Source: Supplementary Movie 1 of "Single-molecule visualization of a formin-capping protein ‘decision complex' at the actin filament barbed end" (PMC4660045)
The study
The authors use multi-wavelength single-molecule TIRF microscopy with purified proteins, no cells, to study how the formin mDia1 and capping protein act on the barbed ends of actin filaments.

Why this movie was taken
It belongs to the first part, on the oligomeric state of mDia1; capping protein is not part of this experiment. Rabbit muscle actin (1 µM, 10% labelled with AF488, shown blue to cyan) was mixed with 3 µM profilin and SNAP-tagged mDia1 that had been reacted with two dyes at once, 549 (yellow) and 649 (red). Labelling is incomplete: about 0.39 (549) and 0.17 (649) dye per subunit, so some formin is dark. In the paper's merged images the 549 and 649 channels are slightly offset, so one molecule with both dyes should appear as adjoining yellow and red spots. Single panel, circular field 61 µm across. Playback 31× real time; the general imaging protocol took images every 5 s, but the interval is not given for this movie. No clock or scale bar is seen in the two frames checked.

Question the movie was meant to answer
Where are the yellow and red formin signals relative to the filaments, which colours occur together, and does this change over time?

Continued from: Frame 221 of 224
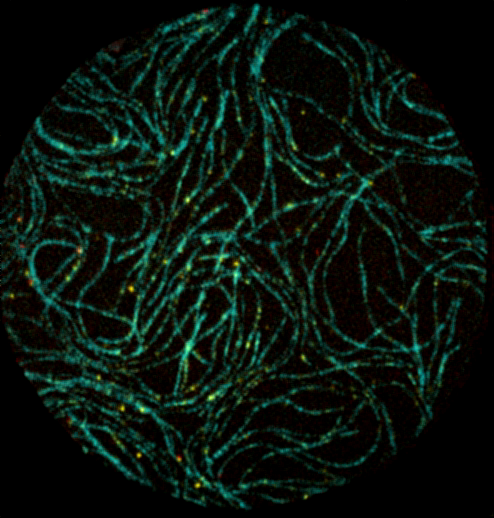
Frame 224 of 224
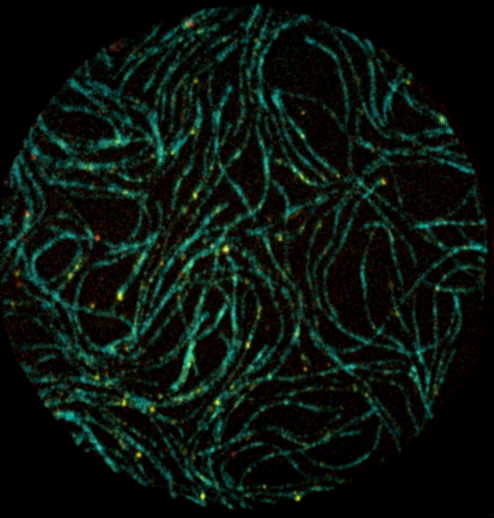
MDia1 is still driving filament ends as the movie closes. On the looped filament at left, the 649-mDia1 moves nearly 3 µm beyond the loop, supporting my reading of it as a tip; filament sweeping probably adds to its pace. A 549-mDia1 at right of centre advances 1.7 µm, about 40 subunits per second at 5 s per frame, and a 649-bearing spot near the upper rim moves about 2.4 µm.

Left of centre, the 549 signal elongates, then two spots lie about 3.5 µm apart, one at a filament end. These are probably two separate formins, but I cannot say which is the earlier tip. The unclassified two-dye spot near the bottom vanished at once, so it was probably a brief visit, while isolated 549 spots remain fixed.

The original two-dye complex can still be picked out close to the left rim, fainter in both dyes, about 1.5 to 2.5 µm from its 549 neighbour, which still shows no clear 649. Its long joint travel supports a stable complex of at least two mDia1 subunits; exact stoichiometry would need dye counting.

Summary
Purified mDia1 holds filament barbed ends and speeds their elongation, probably by feeding them profilin-actin through its FH1 domains. Times assume 5 s per frame, an interval not given for this movie. At the start, filaments are mostly 1 to 2 µm long and almost no formin spot lies near one. By frame 29 (about 2.3 min), a few formin-tipped filaments have outgrown the rest, one reaching 13 µm. That filament reaches about 27 µm by frame 57 (4.7 min) and 40 µm by frame 85 (7 min), with both dyes on its tip until it nears the rim around frame 92. Tips carrying either dye then advance at roughly 35 to 45 subunits per second, while unmarked filaments had mostly lagged; earlier work found about 44 with similar actin and profilin (PMC4660058). From about frame 139 (11.5 min), another two-dye complex travels on one end, pausing where filaments cross, and can be followed with fair confidence to the left rim at frame 224 (18.6 min). By then the filaments form a dense, bent and bundled network.

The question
The movie answers this with two strong examples. Moving 549 and 649 signals sit at growing filament ends; other spots are fixed off filaments or visit briefly. The share of 549 spots lying near filaments rises from about 1 in 30 at the start to two thirds by frame 85, when chance would give about a fifth. Most tips carry one visible dye, as incomplete labelling predicts. Both dyes travel together, at a constant small spacing, on the longest filament's tip (frames 15 to 92) and on the later complex (from frame 139). The later complex keeps its 649 through repeated close passes by a 549 neighbour that never clearly gains any (frames 178 to 224). Fixed spots agree: one two-dye spot lost 649 in a single step and kept 549 (frame 111), as one bleaching dye would; another lost both together (frame 157), as one departing complex would. This supports a stable complex of at least two subunits. It neither proves a dimer nor excludes exchange of dark or same-dye subunits.

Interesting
First, the two-dye tip nearly stops at crossing filaments while its filament bows, then the filament straightens (frames 171 to 175). mDia1 may keep inserting subunits against an obstacle, storing length as a bend. Confidence is low to moderate, because filaments sweep sideways and this was seen once. Anchored filaments with measured contour length and a microfabricated barrier would test it.

Second, this complex apparently joined an end that had carried no visible formin (frame 139). Preassembled mDia1 may capture existing barbed ends as well as nucleate. Confidence is moderate; dark formin could already have been there, or a mobile filament could have brought the complex. Adding labelled mDia1 to tethered, preformed filaments in flow would test it.

Third, formin-tipped ends keep their speed late, despite much polymer: typical 549 tips move at about 41 subunits per second in the first 5 min and 38 in the last 3. Profilin-actin may remain above what limits FH1-fed growth, perhaps because the chamber holds a large reserve. Confidence is moderate for the steady pace, since it does not depend on the exact interval, and low for the cause. Tracking anchored filaments while measuring the monomer pool would test it.

